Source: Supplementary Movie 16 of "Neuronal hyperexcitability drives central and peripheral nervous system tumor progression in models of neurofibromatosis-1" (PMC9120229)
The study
The authors culture neurons from mice with different Nf1 gene mutations, record their activity with multi-electrode arrays and calcium imaging, and test how drugs affect that activity and the factors the neurons secrete.

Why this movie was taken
It is the before-treatment recording of a pair; the other movie follows IN-1, a pan-RAS inhibitor (1 µM). The cells are primary dorsal root ganglion (DRG) sensory neuron cultures from postnatal day 4-10 Nf1+/neo mice, heterozygous for an Nf1 allele inactivated by a neomycin cassette, about 10 days in culture. They are loaded with the calcium dye Fluo-8 (greyscale, brighter when calcium rises). Single panel, wide-field imaging, ×10 objective. The methods give acquisition at 15 Hz over a 1 × 1 mm field (2048 × 2048 pixels); whether this 300 × 300 pixel file keeps that rate or the full field is not stated. No clock or scale bar is visible.

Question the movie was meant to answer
What calcium activity do these cells show before the RAS inhibitor is added, for comparison with the recording after it?

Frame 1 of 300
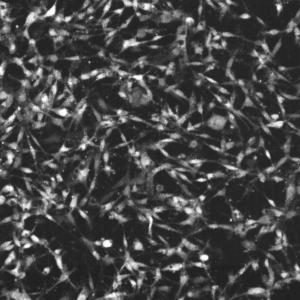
This is a mixed sensory ganglion culture in which calcium stands in for electrical activity. When a DRG neuron fires, voltage-gated calcium channels open and Fluo-8 brightens quickly, then fades over a slower time course as pumps and exchangers clear the calcium. The few large, rounded cells, some with smaller cells pressed against them, are probably neuronal somata. The far more numerous slender, bipolar cells, often aligned end to end, look like Schwann cells, perhaps with some fibroblasts. Fluo-8 loads all of these types, and glia can raise calcium too, through release from internal stores, so a flash alone will not identify a neuron.

These cells keep one working Nf1 allele. Neurofibromin normally speeds GTP hydrolysis by RAS, so reduced dosage is expected to leave more RAS active. This recording sets the baseline for asking whether any spontaneous activity depends on RAS.

At this moment the culture is dense and well loaded, with intact, extended cells and fine processes linking many of them. A few compact, rounded cells are very bright, which could mean high calcium, heavy dye loading, greater thickness or poor health. One frame cannot separate these or show who is firing; only brightness changes over time can.

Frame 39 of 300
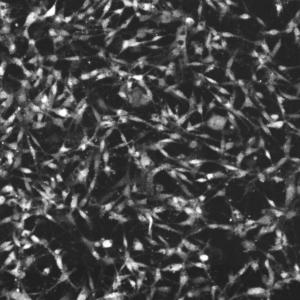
Most of the culture holds a steady calcium level over this interval, and one cell is clearly coming down from a rise that began before the recording. A faint, broad cell in the gap beside the long, curved cell near the centre loses about a third of its signal by frame 28 and then stays at that lower level. Its neighbours keep their intensity, so bleaching or a focus shift is unlikely. The smooth, slowing decline fits pumps returning calcium to stores or out of the cell. Its flat, spread shape suggests a fibroblast or glial cell, but identity is unproven.

The small ring-shaped cell below the centre ends only about 3% dimmer, too little to call a calcium event. In the opposite direction, a small compact cell among the slender ones right of centre gains about a tenth, gradually, which could be a slow rise or a slight change of shape.

The large rounded presumed neuronal somata show no flash. Nothing spreads from cell to cell, so baseline activity here looks sparse and unsynchronised so far.

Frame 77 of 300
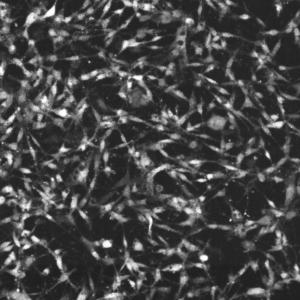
Three structures now raise calcium within a few frames of each other, and then recover at very different speeds. A compact, rounded cell at the edge of the large cell-free gap creeps upward for several frames, jumps steeply around frames 46-48, peaks near frame 49, halves by about frame 58 and is back at its starting level by the end. This fast upstroke and prompt recovery fit a burst of action potentials opening voltage-gated channels, so the cell is probably a neuron, the first convincing candidate here, though store release in a non-neuronal cell is not excluded.

Fine beaded processes crossing the gap above it begin to brighten at about frame 44, reach half their rise by frames 48-50 and stay bright. They look like an axon with calcium rising in its varicosities. The brightened line can be followed back through the slender cells to the arch of the long, curved cell near the centre, with no visible link to the flashing soma.

The curved cell rises in the same window, its descending limb at about the same time as the process and its arch some frames later, peaks near frame 65 and declines only gradually. It may be the source of the process, or a glial cell contacting an axon and responding to it: Schwann cells answer neuronal ATP with calcium spikes (PMC4876115). The near-common start could also be chance. The large presumed somata stay steady and no wave crosses the culture.

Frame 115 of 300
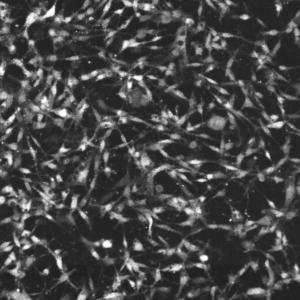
The culture is mostly quiet over this interval, and the cells that were active earlier are recovering rather than firing again. The compact presumed neuron at the edge of the large gap stays at its resting level throughout. The long, curved cell near the centre keeps clearing its calcium until about frame 101, losing roughly half of the rise it had left at frame 77, then levels off above its earlier resting level with a slight upturn near frame 110. A decline lasting tens of frames, against fewer than twenty for the presumed neuron, means slower removal or continuing entry or release, which fits glia but does not prove it.

The beaded processes crossing the gap lose about a third of the brightness they gained but do not return to their starting level. Varicosities that stay this bright may be holding raised calcium, or may have swollen or gathered dye, since nothing here shows repeated bursts.

The small ring-shaped cell does not change measurably. The large presumed neuronal somata show no detectable burst, though single spikes could be missed. A silence this short fits sparse, irregular baseline activity and does not show that these neurons cannot fire.

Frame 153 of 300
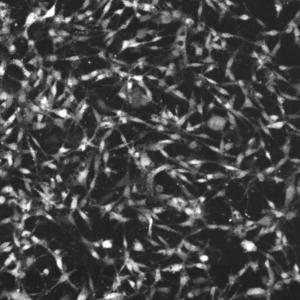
The long, curved cell near the centre loads calcium a second time, and later in the same interval the presumed neuron fires again. The curved cell climbs from about frame 118, peaks near frame 130 almost as high as before and is back near its level at the start of the interval by frame 153. It had not fully cleared the first rise, so this is a repeating transient superimposed on incomplete recovery. Arch and limb rise together this time. Cycles of store release and refilling, or repeated firing with slow clearance, could both produce it.

The rounded cell beside the gap then creeps up from about frame 137 and rises abruptly between frames 148 and 151. It is the same soma that flashed near frame 49, with the same outline, height and upstroke. A slow climb before a steep jump resembles a cell drifting toward spike threshold and then bursting, so it is probably a spontaneously active neuron, though regenerative store release is not excluded. Its decay has only just begun.

The beaded processes respond to neither event and fade slightly, so the earlier near-common start of soma, process and curved cell is not repeated. Adjacent slender cells and the large presumed somata hold steady, so activity is confined to individual cells.

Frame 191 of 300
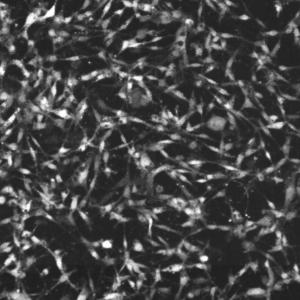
Both active cells clear their calcium in this interval, each at its own pace. The rounded presumed neuron beside the gap halves its signal by about frame 161, has lost most of it by frame 166 and is close to resting by frame 172. This decay matches the one after its first flash almost frame for frame, so each burst probably ends promptly and the same removal by pumps, exchangers and perhaps mitochondria follows.

The long, curved cell falls more slowly, reaching the resting level it had before its first rise by about frame 173. It stays there until about frame 185, then begins to climb again, slightly at first. Full recovery followed by a renewed slow rise fits a cell that recharges and reactivates itself, without a visible trigger from the neuron.

The beaded processes hold the raised brightness they have kept since the first event. One varicosity at a branch point gains a little near frame 190, too little and too local to call a new signal along the axon, and long after the soma's burst. Slender neighbours and the large presumed somata show no transient, so activity remains sparse and local.

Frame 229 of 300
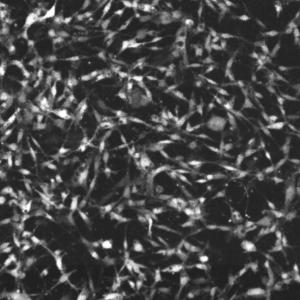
The long, curved cell completes a third calcium rise, and the presumed neuron fires a third time as it falls. The curved cell climbs to a peak near frame 209, about 80 frames after its second, and is more than halfway down by frame 229. Its spacing of 65 and then 80 frames suggests a loosely regular oscillation, as expected if stores release and refill, though slow bursting in an excitable cell could look the same.

The rounded soma beside the gap jumps between frames 221 and 225 and is already fading at frame 229. Its peak matches the earlier two, so this looks like the same stereotyped burst, now about 73 frames after the second where the first gap was about 103. Irregular intervals with a constant shape fit intrinsic spontaneous firing, though regenerative store release could also repeat.

The two cells keep separate timing: the curved cell peaked before this flash and falls through it, so neither consistently drives the other. A single varicosity on the beaded processes brightens slightly around the flash, but the rest of the line does not.

Calcium also rises slowly in two other cells: the faint, broad cell beside the curved one, which had dimmed at the start of the recording, and a stubby cell in a dense cluster far from the gap. Their rises take tens of frames, so they are probably glia or fibroblasts. The large somata show no transient.

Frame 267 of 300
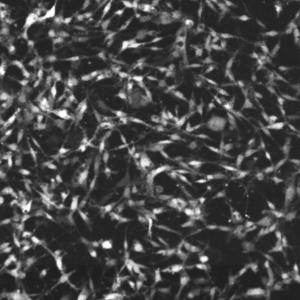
The presumed neuron beside the gap clears its third calcium load while the long, curved cell near the centre begins a fourth rise. The soma nears rest by about frame 242 and stays quiet. Its decay again repeats the earlier ones, so calcium removal is keeping up with activity and shows no sign of fatigue or overload.

The curved cell finishes falling by about frame 249, without quite reaching its lowest earlier level, then brightens along its arch and descending limb to a peak at about frame 266. That is some 57 frames after its third peak, so its rises recur every 57 to 80 frames. Recurrence with a slower rise and fall than the soma's fits repeated release from stores, for example through IP3 receptors in a glial cell, but the frames do not show the source. No wave joins it to the soma, and the order and delay between the two have varied from event to event, so a causal link is unsupported.

The faint, broad cell beside the curved one peaks near frame 240 and falls back, and the stubby cell in the distant cluster also recovers. The broad cell decays while its neighbour rises, so these touching cells do not share one calcium signal.

The beaded processes change little apart from dimming at one varicosity. A small bipolar cell below the gap shortens toward a rounded body, which is movement and not a calcium event. The large somata show no transient.

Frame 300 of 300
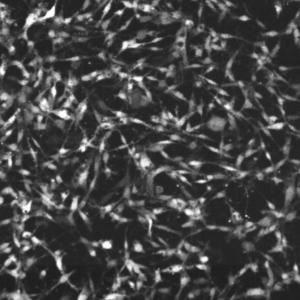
The long, curved cell near the centre clears its fourth calcium load while a cell elsewhere switches on. The curved cell loses most of this rise by frame 285 and is near its between-rise level at the end, as removal by pumps and uptake into stores outpaces entry or release. Four similar cycles, with slower rises and falls than the soma's, still leave two readings: a glial or fibroblast-like cell with store oscillations, or a slow, unusual excitable cell. The beaded line that brightened with it once, and never again, does not decide between them.

A cell in a dense cluster well away from the gap brightens by about two fifths between frames 269 and 277 and holds that level to the end. It rises about as fast as the presumed neuron but does not recover, so calcium entry or release is probably continuing. Its neighbours do not follow, so this is another single-cell event.

The presumed neuron beside the gap shows no fourth flash, the beaded processes change little, and the large somata show no transient.

Across the recording, the Nf1+/neo baseline is sparse but repetitive: three bursts in one presumed neuron, four slower rises in one curved cell and a few single events, without sustained synchrony or spreading waves. With so few active cells, a drop after IN-1 in this field alone would be weak evidence for RAS dependence.

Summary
In this sensory ganglion culture, Fluo-8 reports calcium in neurons and glia-like cells together. Firing can open voltage-gated channels and stores can release calcium; pumps and exchangers then restore the resting level. Most cells held steady.

One compact rounded cell beside the large gap, probably a neuron, flashed three times, peaking near frames 49, 152 and 225. Each flash had a slow foot, a steep rise of a few frames and a fall to half within 8-9 frames. A long curved cell, possibly glial, rose four times, peaking near frames 65, 130, 209 and 266 and falling more slowly. Beaded processes, probably an axon, brightened once around frames 44-52, together with the first soma flash and the first curved-cell rise, then faded only partly. A broad cell beside the curved one was falling at the start and rose again to frame 240; a stubby cell in a distant cluster peaked near frame 233; another clustered cell switched on near frames 269-277 and stayed high. No spreading wave or lasting synchrony appeared.

At 15 Hz the file would last 20 s. However, an isolated small cell moved about 10 µm (if the field is 1 mm wide) and changed shape between frames 1 and 300, far too fast for a crawling cell in 20 s, so the frames are probably spaced more widely and intervals are given in frames.

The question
Before IN-1, these Nf1+/neo cultures show sparse, repeated, local calcium transients in a few cells. The clearest are the rounded presumed neuron, bright at frames 49, 152 and 225 but near rest at 77, 191 and 300, and the curved cell with its four slower rises. The two large presumed somata show no transient, only a slow dimming of about 12%.

The movie answers the question partly. It shows that baseline activity exists and repeats, but cell identity is unproven, single spikes may be missed, and the frame rate is uncertain. The companion recording after IN-1 shows a different field with no matching cells, and a few cells there still flash repeatedly. The pair therefore cannot follow the same cells through treatment, and RAS dependence or a mutant difference needs counts across many fields, with vehicle and wild-type controls.

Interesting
1. The isolated small cell's movement and reshaping, and a small bipolar cell shortening after frame 250, imply a longer time base than 20 s. Fairly sure of the movement, which remains after drift correction; less of its cause. Check the original timestamps.

2. The curved cell repeats its transient every 57-80 frames without recruiting neighbours. This could be glial store oscillation, or slow bursting in an unusual neuron. Low confidence in identity. Test with S100/Sox10 versus neuronal staining, tetrodotoxin, and store depletion with thapsigargin.

3. The beaded line runs from the curved cell's arch across the gap and brightened with it only at the first rise, within a few frames of the soma's first flash, then stayed raised. A shared drive, an axon exciting a glial contact, or chance could explain the coincidence; lasting brightness could mean held calcium, swelling or early axon degeneration. Low confidence. Trace axons by sparse labelling, image faster at higher magnification while stimulating single somata, and follow process integrity afterwards.

